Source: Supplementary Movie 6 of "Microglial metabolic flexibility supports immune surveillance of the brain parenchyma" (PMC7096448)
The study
The authors use two-photon imaging of mouse brain, in vivo and in acute slices, to ask which nutrients microglia use and how their shape, process movement and response to damage depend on them.

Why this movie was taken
It is one of the laser-lesion tests in acute hippocampal slices from adult CX3CR1-EGFP/+ mice, in which microglia express EGFP (shown in white on black). The slice was kept in glucose-free artificial cerebrospinal fluid (blue label, Aglycemia) with EGCG, 100 µM (red label), an inhibitor of glutamate dehydrogenase used to block glutaminolysis, for about 75 min before imaging. Single panel, after an opening title card; 1 min per frame for 30 min, with a focal laser lesion at minute 15. The lesion itself is autofluorescent; the red circle probably marks it, though the text does not say so. Field 136 x 136 µm. Images for analysis are projected z-stacks.

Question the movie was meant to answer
What do the microglia and their processes do before and after a local laser lesion under this treatment?

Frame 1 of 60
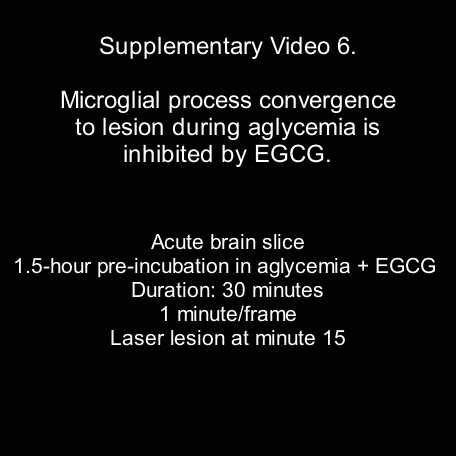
Microglia, the resident immune cells of the brain, are about to be tested for whether they can respond to injury when two of their fuels are restricted. In healthy tissue each cell keeps its soma in place while actin-driven, branched processes continually extend and retract through the surrounding neuropil. Damaged cells release ATP, and in other work microglia sense it and its breakdown product ADP through P2Y12 receptors, sending nearby processes to the wound within minutes to wall it off.

That movement costs ATP. Without glucose, glycolysis loses its main substrate, but glutamine can still be converted to glutamate and then, partly through glutamate dehydrogenase, to α-ketoglutarate for the mitochondria. EGCG is used here to block that step, although it is not perfectly selective (it also inhibits glutamate uptake in rat brain membranes, PMC3775299) and both treatments also reach neurons and astrocytes.

No cell is visible yet: the frame is a title card, so the state of the microglia is unknown. Its 1.5 hours of pretreatment fits the roughly 75 minutes in the background if it is counted up to the lesion and not to the start of imaging; either way the cells should be well into deprivation. The card also announces inhibited convergence, which is the authors' conclusion; the 15 minutes before the lesion will show whether the processes are still moving at all.

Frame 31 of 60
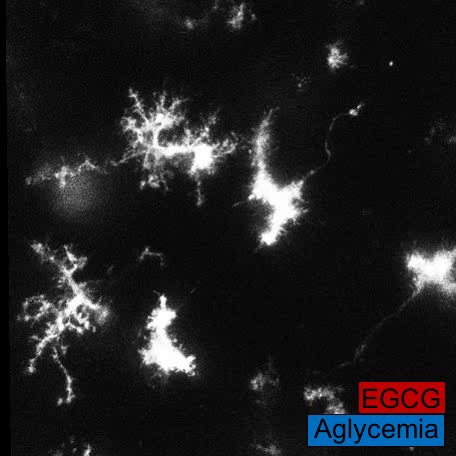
The microglia are alive but unevenly ramified going into the injury test; no lesion is visible yet, so this is probably the pre-lesion baseline. All of them keep their cytosolic EGFP, which would leak out if membranes had ruptured, so about 75 minutes of restricted fuel has not lysed these cells.

Two cells still hold branched arbors with fine side branches. Others are compact, with thick, stubby arms fringed by short protrusions, and two of these send out a single long, thin process, one carrying a bulb just short of its visible end. Between them lies wide neuropil with few visible processes, so fewer tips would be near a wound there.

The compact cells may have withdrawn branches as fuel ran short, leaving the thin processes as remnants. In a companion slice of this study, branched microglia became thick-armed cells with thin spikes within about 40 minutes of adding EGCG during aglycemia, so this shape fits the drug combination. Slicing alone also makes microglia retract, however, and without an untreated baseline of these same cells this movie cannot separate the two. One time point also cannot show whether any process is moving.

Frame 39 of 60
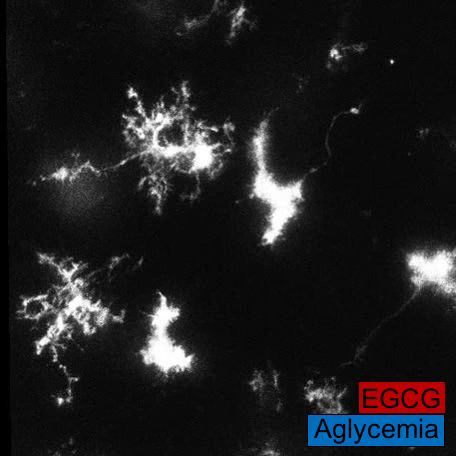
The ramified microglia are still surveying the neuropil, so restricted fuel has not frozen them. In about eight minutes, one branch of the upper ramified cell lengthens by roughly 7 µm while a neighbouring one shortens and curls. The lower cell pulls back a tip on one side and sends others out on the opposite side, some into territory where only a small process fragment was visible before. Opposite movements within one cell argue against simple tissue drift, although small focus changes could hide or reveal fine branches.

Such remodelling needs ATP for actin turnover, so these cells probably still draw on residual glucose, lactate, fatty acids or incompletely blocked glutamine use. The compact cells are quieter: fine spikes come and go, but their thick arms and long thin processes hold their positions, with no progressive collapse. No lesion is visible yet. If convergence later fails, total loss of motility before injury would not explain it, at least for the ramified cells.

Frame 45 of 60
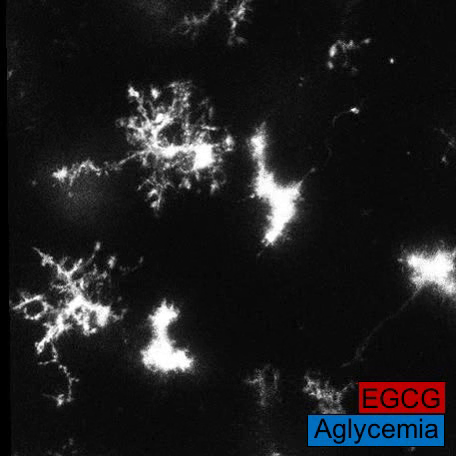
The ramified microglia are still surveying right up to the point when the lesion is due, so the fuel restriction has not visibly stopped them over this baseline. The lower cell pushes one upper branch outward by roughly 6 µm in six minutes, mostly over the last three or four. That is about 1–2 µm/min, within the range reported for surveying microglia in healthy tissue. Meanwhile, its neighbouring fine processes rearrange and partly fade, and one thick tip narrows to a filament. The upper cell reworks its tips while its main branches stay put. Growth in one place and loss in another, with no shared direction, fits continuing actin turnover, not a response to a wound.

The compact cells still change only their fringing spikes. The long thin process of the central one nearly disappears and then partly returns, while its bulb stays in place; a slight focus shift explains this better than retraction. No lesion or convergence is visible yet.

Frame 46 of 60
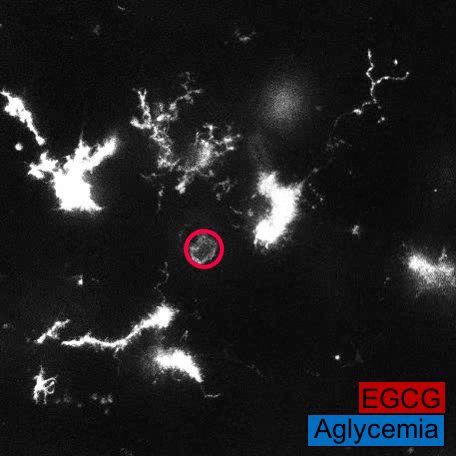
The laser has now injured the tissue, leaving an autofluorescent, ring-like scar about 9 µm wide between the microglia. The damaged cells have probably begun releasing ATP, the cue that should draw processes inward. No microglial process has reached the scar yet. The nearest clear one, a thin filament from the lower compact cell, stops roughly 7 µm short of its edge; fine filaments from the central compact cell and the upper ramified cell end about 10 and 13 µm away. One frame cannot show whether any is advancing.

The abrupt change in the cells is almost certainly a shift in imaging depth, not a one-minute transformation: a former blur becomes a bright, sharp microglion, the lower ramified cell drops out, and the central compact cell keeps its position. Convergence must therefore be judged from this frame onward.

At this depth the central cell's long process continues past its bulb into a branched tip, so it is less likely to be a remnant of withdrawal.

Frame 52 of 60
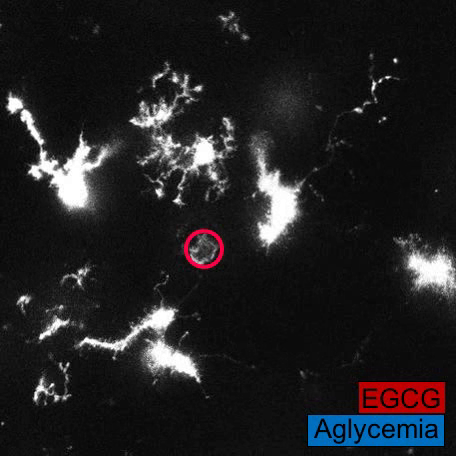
Six minutes after injury, the microglia are still motile but are not massing on the wound. The upper ramified cell makes the clearest possible response: a swollen tip on its lesion-facing side comes about 3 µm closer in the first two minutes, then stalls roughly 10 µm from the scar. Beside it, a fine filament shortens by about 3 µm and a swollen tip takes its place. The central compact cell's wound-side filaments disappear within a few minutes, and the lower compact cell's hooked filament loses 1–2 µm of reach. A very faint straight filament from the same cell points at the wound but can be followed only to about 6 µm from it. No processes encircle the scar.

In a companion slice of this study without glucose but without EGCG, processes had already packed the scar by this time. Lack of glucose alone therefore need not prevent recruitment. Here, residual motility without sustained, shared direction may mean that ATP supply limits directed extension, though weaker purine release or P2Y12 signalling would look similar.

The focal plane is also still drifting: the upper cell's soma sharpens as the left cell's arm blurs, so its apparently fuller arbor is not proof of growth, and even the short advance is tentative.

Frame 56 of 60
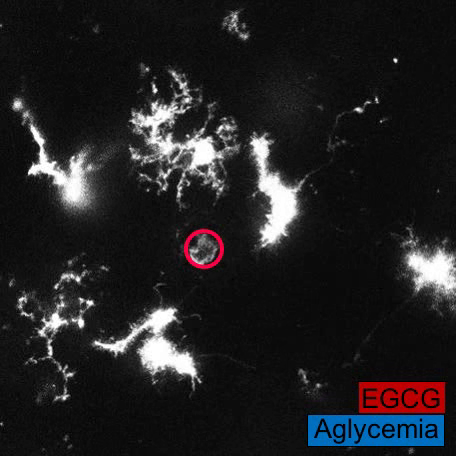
Ten minutes after injury, the microglia are still remodelling but have not converged on the wound. On the lesion-facing side of the upper ramified cell, the leading process flattens its swollen tip into a short sideways bar and comes within about 8 µm of the scar one to two minutes into this interval. It then thins and gains nothing more, ending about 9–10 µm away. The branch to one side creeps inward by about a micrometre as a faint tip, while the one on the other side loses its swelling and shortens slightly. The same cell shows a thin process on the side facing away, which drift in focus may have revealed. The lower compact cell's faint straight filament does not advance or make contact.

The scar stays sharp, with no EGFP-filled rim building around it, so processes are not gathering there at this depth. Actin turnover therefore continues without visible mass recruitment. This fits too little ATP for sustained directed growth, but equally a weak purine gradient or impaired P2Y12 signalling.

The lower ramified cell's fragments join into a continuous arbor as the left compact cell blurs, most likely because focus is drifting back toward its pre-lesion depth. That cell survived; its apparent regrowth is not a wound response.

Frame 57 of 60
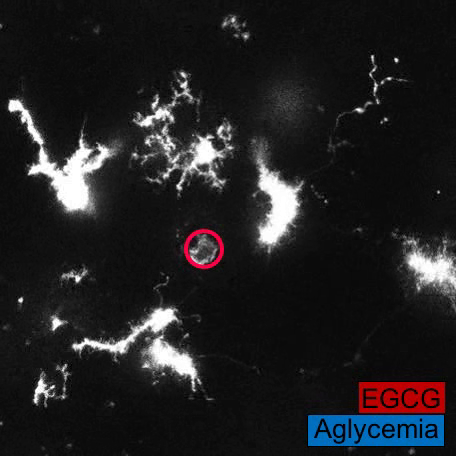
Eleven minutes after injury, the microglia still have not gathered at the wound, and the upper ramified cell has given up ground there. The imaging depth has jumped back: the left compact cell sharpens, the lower ramified cell breaks into fragments, and the central cell's long process shows its forked tip again. That tip has therefore survived, which supports a maintained branch and not a withdrawal remnant.

These neighbouring cells now look most like they did about six minutes after injury, so the two moments can be compared at nearly the same depth. Then, the upper cell's leading process ended about 10 µm from the scar; now its clear part ends about 13 µm away, and the tips on either side are also about 3 µm farther off. The approach was therefore probably not sustained, although the exact minute of withdrawal is hidden by the depth jump.

The lower compact cell's hooked filament is easier to trace but gains no clear ground, and its faint straight filament persists without reaching the wound. The scar still lacks an EGFP-filled rim, so failed recruitment holds at this depth too, without revealing whether energy supply or purine sensing is limiting.

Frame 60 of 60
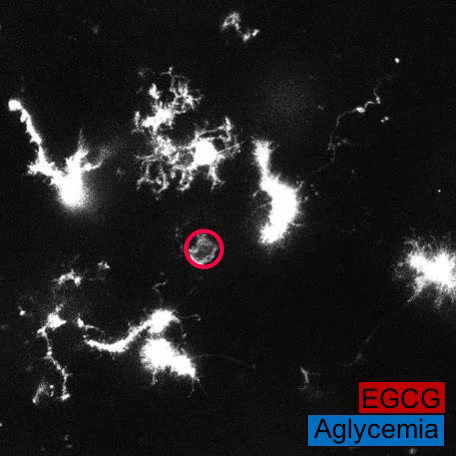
Fourteen minutes after injury, the microglia still remodel their processes but have not converged on the wound. In the upper ramified cell, the leading process stays short and its nearest tips remain roughly 13–14 µm from the scar's edge. At a similar depth five or six minutes ago that process ended only 8–9 µm away, so its early approach has been lost. Lower-left branches of the same cell lengthen by about 3–4 µm over three minutes, partly toward the scar, but only regain the reach seen earlier near this depth. The central compact cell briefly shows a fine wound-side filament that fades within a minute.

Focus is drifting again: the lower ramified cell rejoins into an arbor as the central cell's forked tip fades. The same drift probably explains why the lower compact cell's hooked filament looks shorter and fainter. The scar still lacks an EGFP-filled rim, and the somata stay in place.

Continued motility shows that actin turnover is not abolished. In other work, surveillance depends on THIK-1 potassium channels and injury-directed growth on P2Y12, and blocking P2Y12 leaves surveillance intact, so the two can separate (PMC5783715). Limited ATP or weakened purine signalling could explain this failure; ATP application would help distinguish them.

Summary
Microglia survey the neuropil with actin-driven processes and normally send them to injury along purine gradients sensed by P2Y12, which costs ATP. Here glucose is absent and EGCG should restrict glutamine use. At the first cell frame (31), about minute 0, two cells are ramified and others compact with thick arms. Over the next 14 minutes the ramified cells keep surveying: branches grow in one place and retract in another (frames 39–45), one by about 1–2 µm/min, so they still have usable energy. The compact cells change mainly their fine spikes. The lesion appears at minute 15 (frame 46), with an abrupt change of imaging depth. Through minutes 21–29 (frames 52–60) processes go on remodelling and somata stay in place, but no EGFP-filled rim forms around the scar. The upper ramified cell's leading process comes from about 13 to 8 µm of the scar by frames 53–54, tentatively because focus drifts, and is back at about 13–14 µm by frame 60. Comparison at similar depths supports this withdrawal. Limited ATP may impair directed growth, though weaker purine release or sensing would look the same.

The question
The movie largely answers it. Before the lesion, at least the ramified microglia move their processes, without shared direction (frames 31, 39, 45). Afterwards they keep remodelling but do not converge: in frames 52, 56, 57 and 60 the scar stays free of encircling processes, and the one visible approach is not sustained. The missing convergence is clear at the depths imaged, up to 14 minutes after injury. In companion slices of this study, processes packed the scar within about 6 minutes in aglycemia alone; in glucose they formed a dense front closing on it by 14 minutes, though not yet at its edge. Slicing or lack of glucose therefore need not block recruitment, and the addition of EGCG is the likely reason. These are single slices with different cell densities and lesions, so they do not prove it. Whether motility drops after injury is not measurable, because depth shifts at frames 46 and 57.

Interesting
Undirected remodelling persists while recruitment fails, and the one process that approaches the wound gives up its gain. Surveillance and wound-directed growth may have different energy or signalling needs. I am fairly sure of the dissociation, not its cause. Puffing ATP from a pipette, with purine and microglial ATP sensors, would separate missing cue, failed sensing and energy shortage.

Ramified and compact microglia coexist in the same deprived slice. In a companion movie, adding EGCG during aglycemia turned branched cells into compact, spiky ones within about 40 minutes and slowed their outline changes, so the compact cells here may have gone further along that path. They may differ in fuel reserves, slicing injury or prior state. The difference in shape is clear, its metabolic basis a guess. Following identified cells from before treatment in deep z-stacks, with single-cell ATP imaging and depth-matched controls, would test it.

The compact cell at the field's edge carries many fine spikes by frame 60, with no shared direction. These may be filopodia, which in other work are regulated by cAMP separately from larger surveillance processes. I have low confidence that they increased, since focus changed. Fast volumetric imaging with an actin reporter, plus cAMP manipulation, could test whether filopodia outlast directed growth.

